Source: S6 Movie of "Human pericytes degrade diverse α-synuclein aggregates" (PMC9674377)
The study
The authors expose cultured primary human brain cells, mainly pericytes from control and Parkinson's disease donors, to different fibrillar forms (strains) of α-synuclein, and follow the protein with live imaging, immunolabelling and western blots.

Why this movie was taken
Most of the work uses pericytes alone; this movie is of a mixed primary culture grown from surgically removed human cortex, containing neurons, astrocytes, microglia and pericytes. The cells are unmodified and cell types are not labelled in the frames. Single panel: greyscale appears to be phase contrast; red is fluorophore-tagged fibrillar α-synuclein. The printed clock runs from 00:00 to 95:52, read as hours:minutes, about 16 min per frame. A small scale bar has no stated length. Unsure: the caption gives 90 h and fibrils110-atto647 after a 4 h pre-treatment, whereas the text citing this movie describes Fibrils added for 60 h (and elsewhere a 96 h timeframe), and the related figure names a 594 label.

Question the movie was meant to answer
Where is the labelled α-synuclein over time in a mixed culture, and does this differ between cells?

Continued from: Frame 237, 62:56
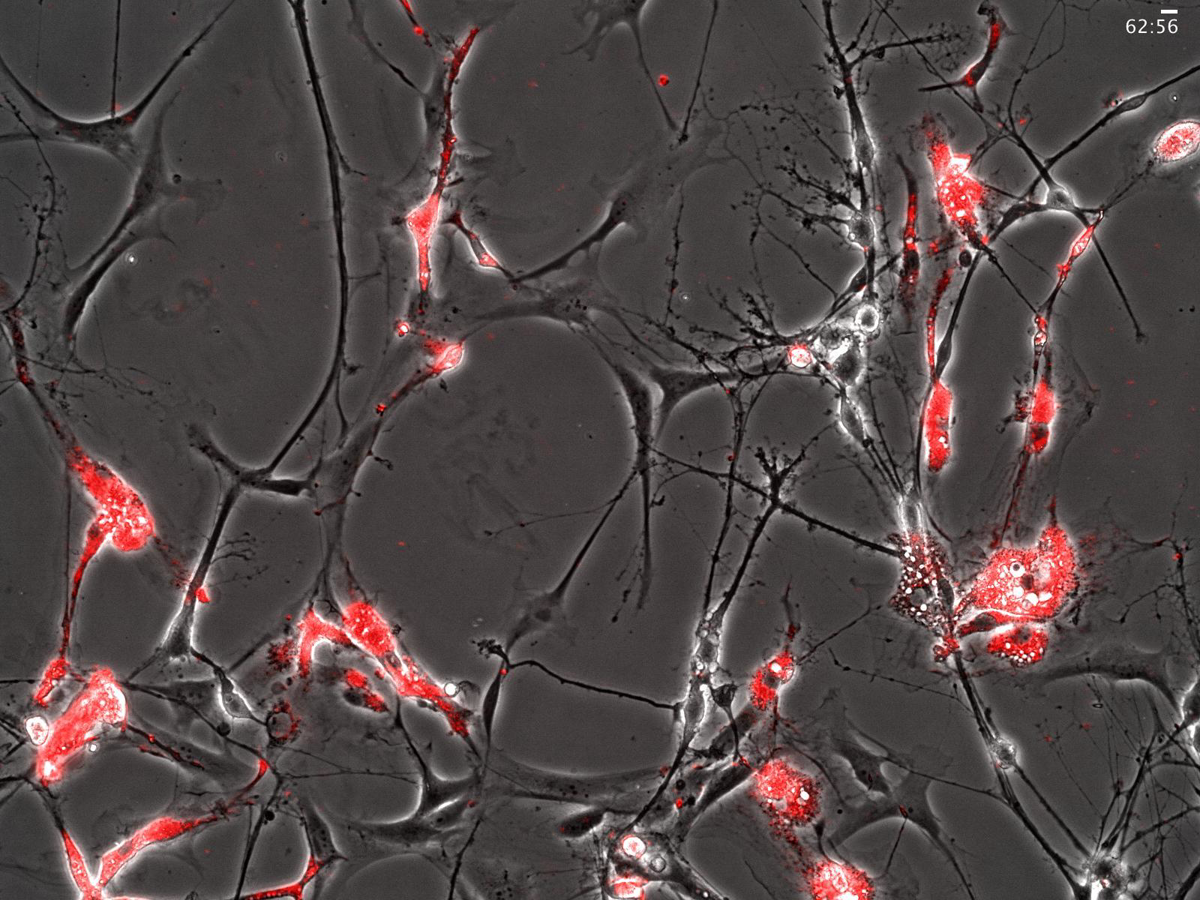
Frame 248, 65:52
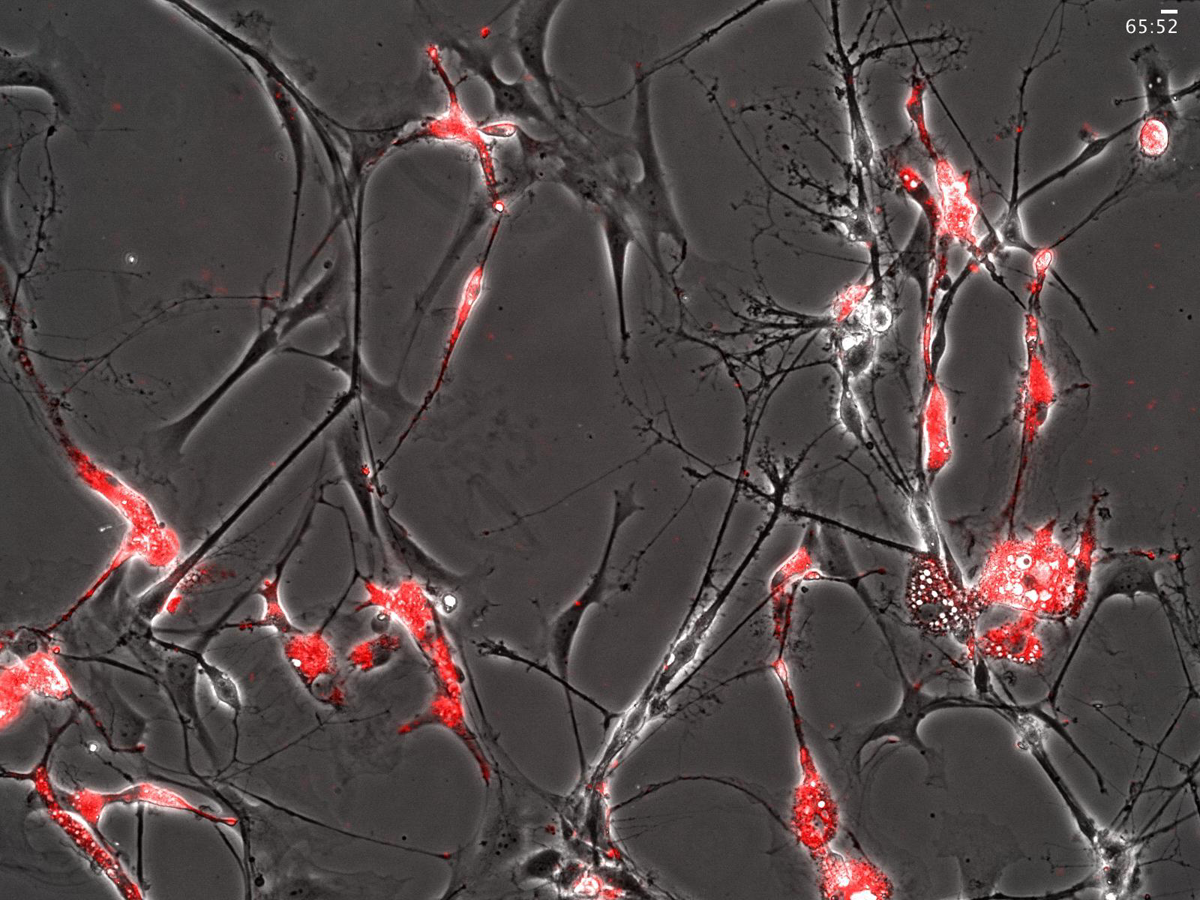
Loaded cells stretch and regroup again, and their fibril label stays with their bodies. The vacuole-rich cell that had spread into a disc below the central bundle becomes teardrop-shaped by about 64:32, trailing a long strand to the loaded cell migrating along the bundle. Its vacuoles and puncta persist, so rounding was probably a reversible shape change rather than a change of cell type. A similar upper pair draws out into a branched and a spindle cell joined by a beaded thread; neither visibly loses label to the other.

The large vacuolated cell has now bordered its dimmer neighbour for about four hours. That neighbour compacts without clearly brightening, which further weakens rapid transfer by contact.

The small rounded, loaded cell that has sat on the flank of the compact, refractile chain since about 16 hours becomes active: from about 65:20 it loses its round shape and creeps up along the chain. Its bright label is its own, and the chain cells beside it still show almost none. Unlabelled flat cells withdraw their bridge to the chain by about 64:32. The small loaded body at left shifts with the bundle, suggesting attachment; uptake remains unproven.

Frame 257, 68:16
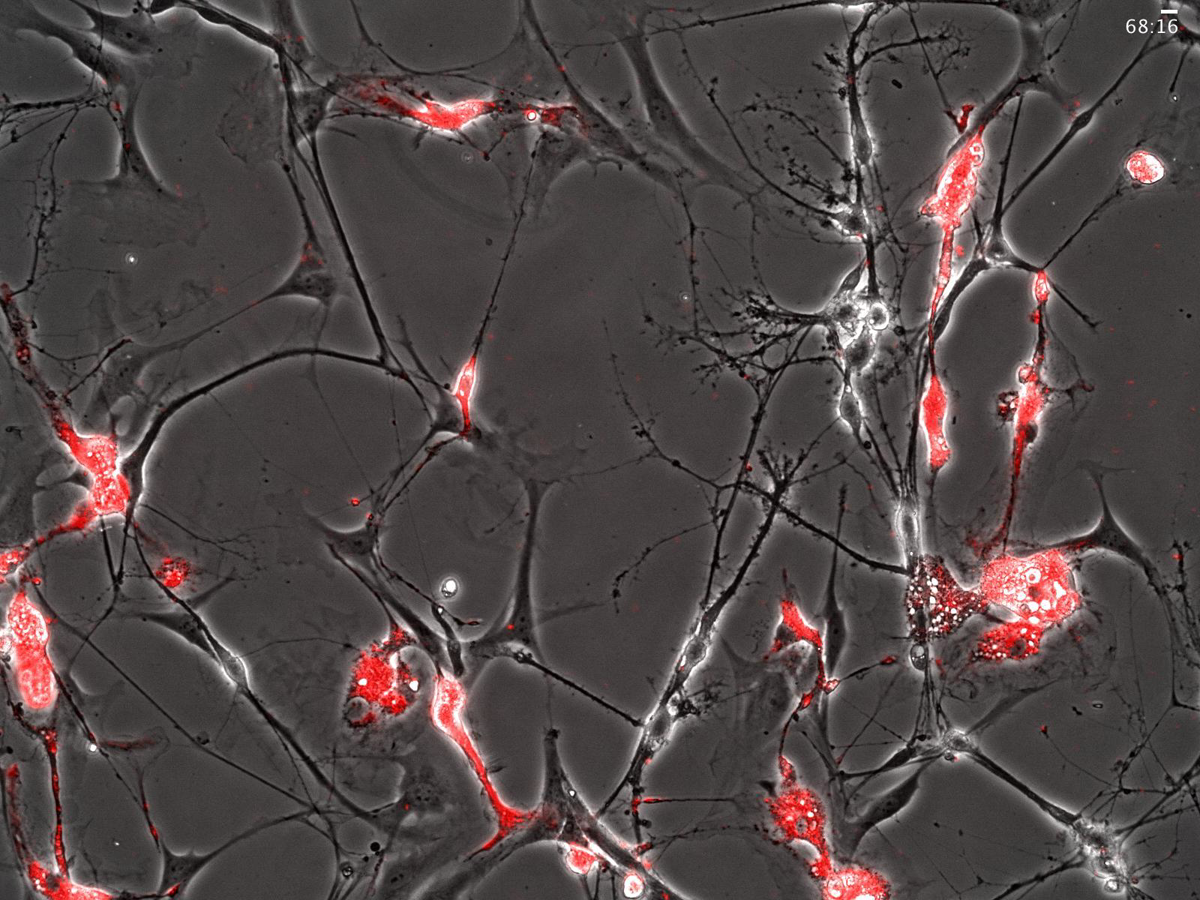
The loaded cells keep regrouping without visible clearance of fibril label. At left, a trailing piece is drawn down onto two small loaded bodies that close together from about 67:12, and by 68:16 they form one compact, vacuolated mass. Reassembly of one cell's parts, fusion and stacking all remain possible.

The small loaded cell that had sat against the compact chain for about 50 hours elongates away by 66:40 and joins the loaded cell above it by about 67:12. It leaves the chain almost unlabelled, so two days beside a loaded cell caused no visible uptake there. Its departure also shows it was a separate, motile cell, probably glial, rather than a loaded member of the chain.

The taut unlabelled bundle at left slackens into an arch between 66:08 and 67:12 and swings against a loaded cell. The small loaded body stays nearly in place and compacts, which weakens my idea that it was attached to the bundle. Above, the branched cell re-forms along the flat-cell network while its spindle partner moves away. The dimmer vacuolated cell spreads against its neighbour but remains much dimmer after six hours of contact.

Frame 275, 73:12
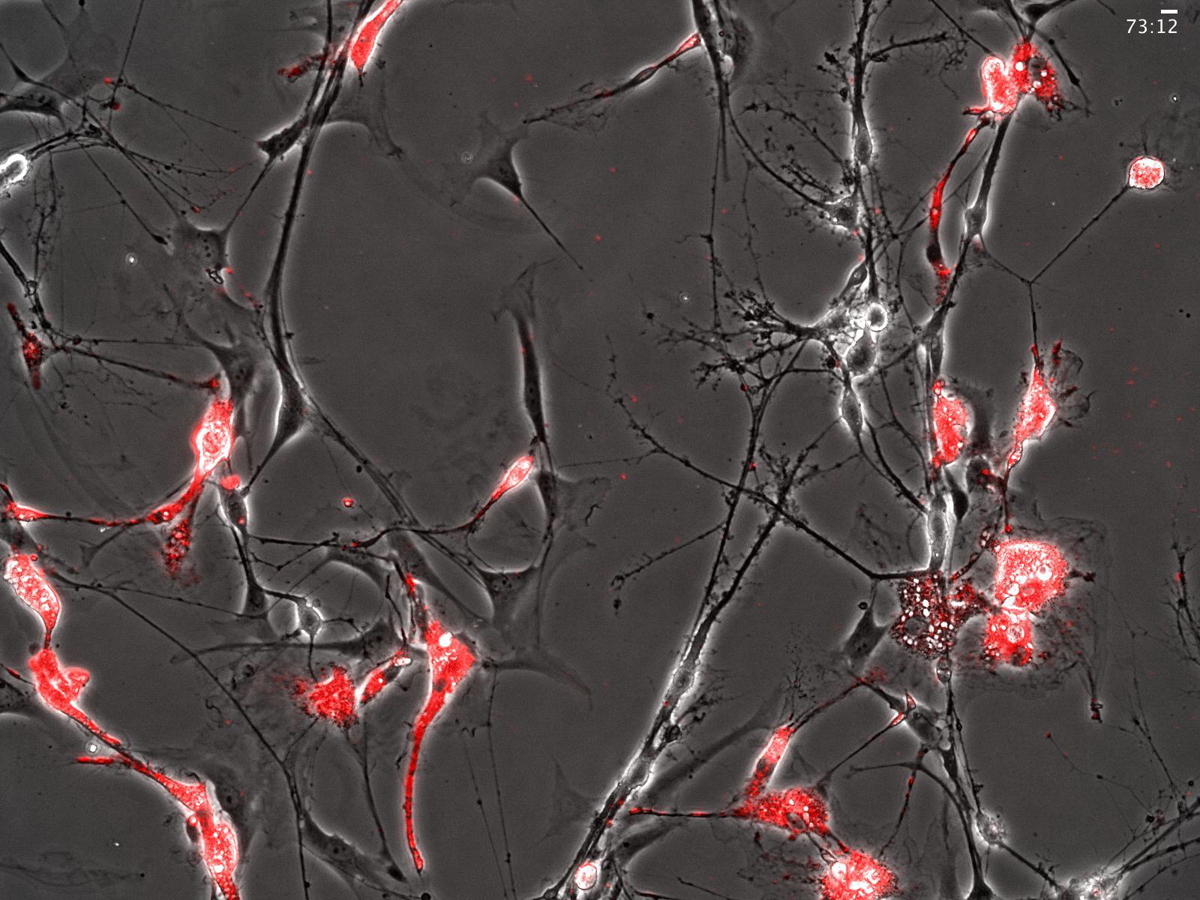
Loaded cells keep changing partners and shape, and their fibril label still shows no clear loss. Below the central flat-cell network, a spindle cell shortens and presses onto its vacuolated neighbour by 69:52, making their border unreadable; by 71:28 they are distinct again, both bright, and the spindle sends out a long, filled process. Here the overlap was temporary contact or stacking, not lasting fusion.

The small loaded body at left stretches along the bundle by 69:04, and by 69:52 a compact piece sits on the bundle while a spread patch of puncta remains behind. If these are its two parts, it was partly attached to the bundle, contrary to my last note. The compact piece then stays beside an almost unlabelled bundle cell. The patch lies on a thin sheet and by 72:24 borders the loaded cell above, so it may belong to a flat cell.

The dimmer vacuolated cell, after about 11 hours against its neighbour, has brightened a little but stays at less than half its neighbour's mean signal. That argues against bulk transfer by contact, although slow gain, by its own uptake, by small transfers or by compaction of existing label, fits. The compact chain remains mostly unlabelled.

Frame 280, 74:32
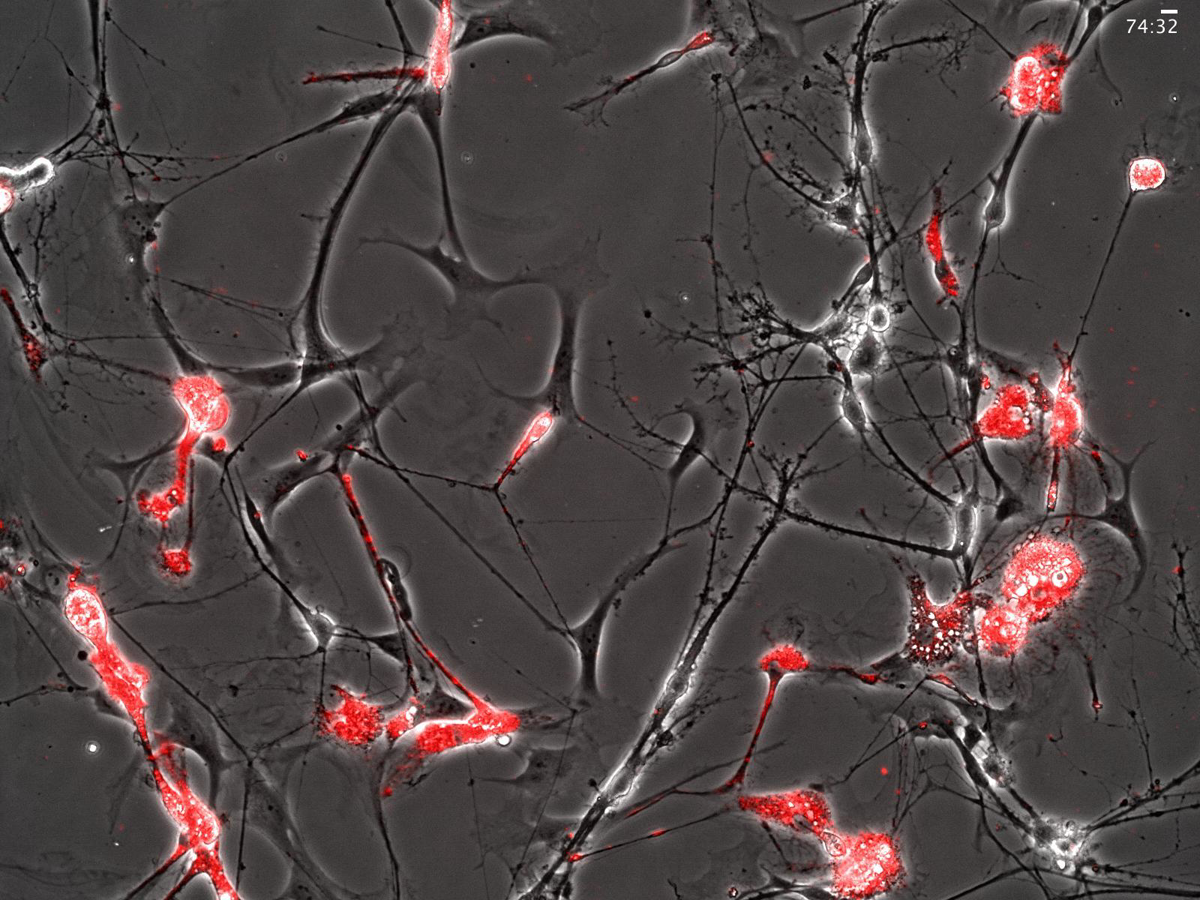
Loaded cells pull in some extensions and lengthen others, and their fibril label follows within minutes. The spindle cell withdraws its long, filled process within about 16 minutes, fans out, then flattens along its neighbour while a thin, labelled process lengthens toward the flat-cell network. Such fast reversal probably reflects actomyosin contraction with endosomes and lysosomes carried along, not clearance. Lower right, a loaded body travels away from its vacuolated partner by 74:00, trailing a long labelled strand. Upper right, the strand linking two loaded cells is lost early and both stay bright, again giving no sign of transfer.

At left, a loaded cell retracts its long arm and rounds up. The patch of puncta beneath it compacts and stays tethered by a thin strand, so it may belong to that cell rather than to a flat cell as I suggested.

The dimmer vacuolated cell looks somewhat brighter as it contracts; concentration of existing label is likelier than transfer, though not proven. Unlabelled flat cells bridge the central gap, still without loading, and the compact chain remains mostly unlabelled.

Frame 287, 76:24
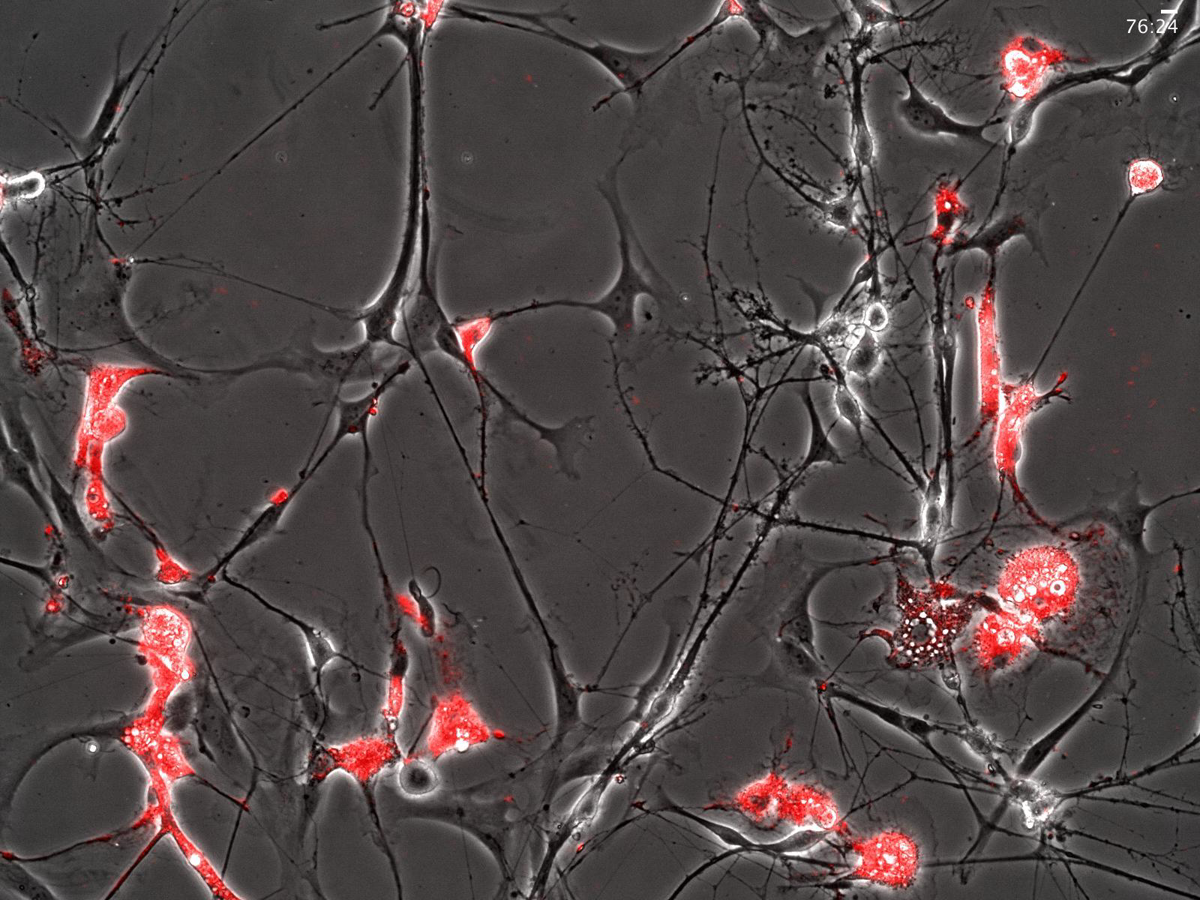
Loaded cells are retracting long extensions and drawing their fibril label back with them, again with no clear loss. At lower right, the travelling body stays stretched from its vacuolated partner until about 75:52, then collapses back against it within some 16 minutes, which suggests release of a process under tension. The spindle cell's thin labelled process pulls away from the flat-cell network, and by 75:52 the cell parts from its neighbour. It leaves a sparse trail of puncta and a labelled piece beside a dark body, possibly remnants on the substrate.

At left, the small compact labelled body that has lain on the bundle beside a loaded cell since about 70 hours moves clear of that cell by about 75:04 and by 76:24 lies against an almost unlabelled cell on the bundle. It appears to be part of the piece that came off a loaded process near 56 hours, so it is a travelling fragment rather than a new one, and internalisation is unproven.

Near the parted pair, an apparently unlabelled flat cell rounds up after 75:52, for division, detachment or death. The dimmer vacuolated cell stays dim after about 14 hours of contact.

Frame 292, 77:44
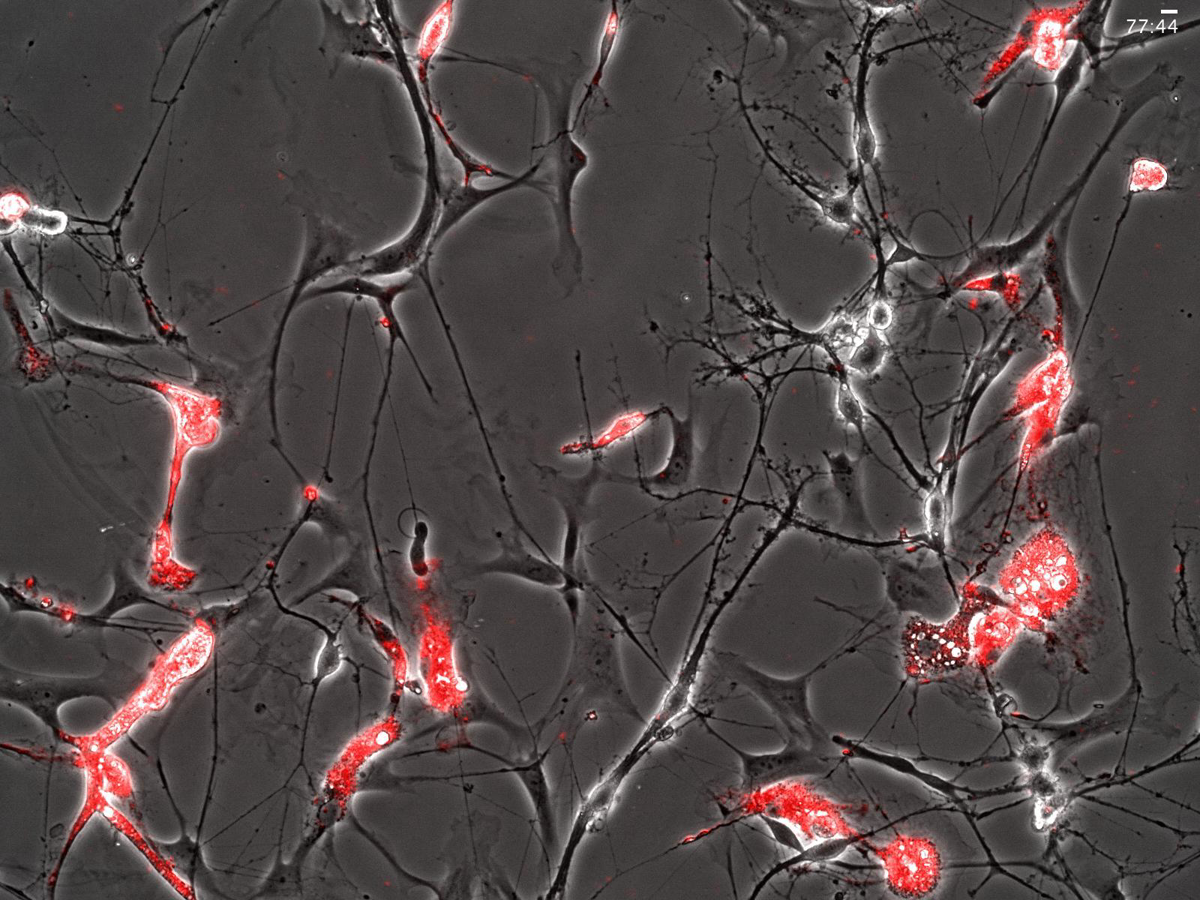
Loaded cells are migrating and reconnecting, and their fibril label shows no clear loss. The central loaded cell lets go of the flat-cell network by about 76:56, stretches into a spindle, then shortens beside a curled, almost unlabelled cell by 77:44. It leaves no visible label behind, so its cargo probably lies in compartments that travel with it.

At left, a loaded cell extends an arm down to a labelled piece that a thin strand had tethered to it, and becomes continuous with it by about 77:12; regathering its own fragment, fusion or overlap would look alike. The cell that left puncta behind now extends back over that trail, probably retrieving some. The small labelled body stays discrete but moves with its almost unlabelled host, which supports attachment but not uptake.

The rounded flat cell re-flattens by about 76:40, apparently as two dark bodies side by side, which argues against death and makes division likely. The dimmer vacuolated cell contracts but remains dimmer, and the compact chain stays mostly unlabelled.

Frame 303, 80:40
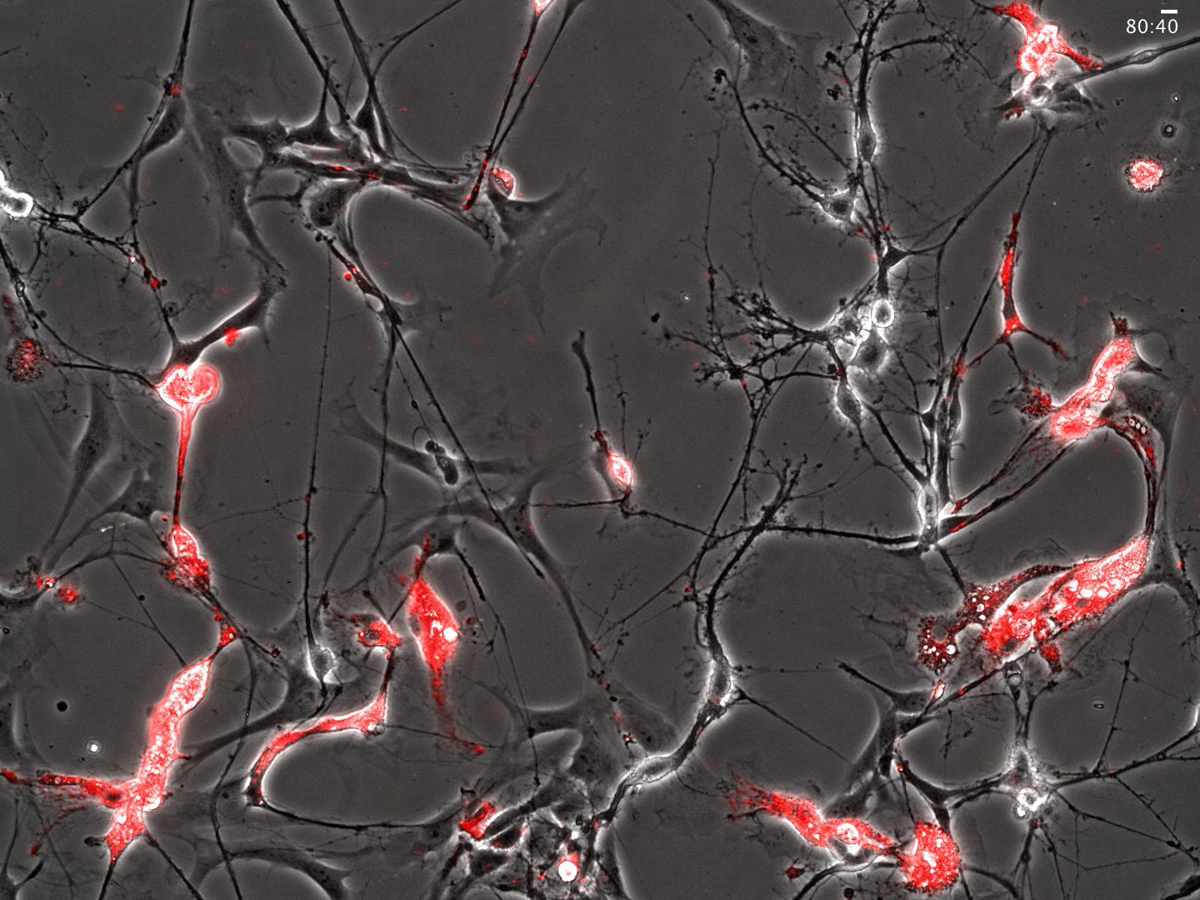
Loaded cells keep their fibril label as they stretch and regroup, while the network around them shifts. At left, the small labelled body travels with its weakly labelled host to the loaded cell by 79:36. It remains discrete on an extending process at 80:40, so an hour of proximity produced neither merging nor visible spread.

Below, the stalk between the loaded cell and the piece it reached loses label near its lower end, and both bodies persist. This weakens my idea of regathering or fusion; a temporary connection or overlap is likelier.

The large vacuolated cell elongates toward the loaded cell above and overlaps the neighbour between them, while the dimmer one still does not catch up. At far upper right, a loaded body loses its tether and becomes ragged but stays labelled, perhaps a dying cell or shed fragment. Beside a loaded cell there, an unlabelled cell rounds up at 79:20, becomes an elongated double body by 79:52 and flattens by 80:40, probably dividing, so proliferation may help keep some cells lightly loaded.

Refractile cells enter from below by 78:16 as the straight, probably neuronal bundle buckles, suggesting lost tension. The compact chain stays mostly unlabelled.

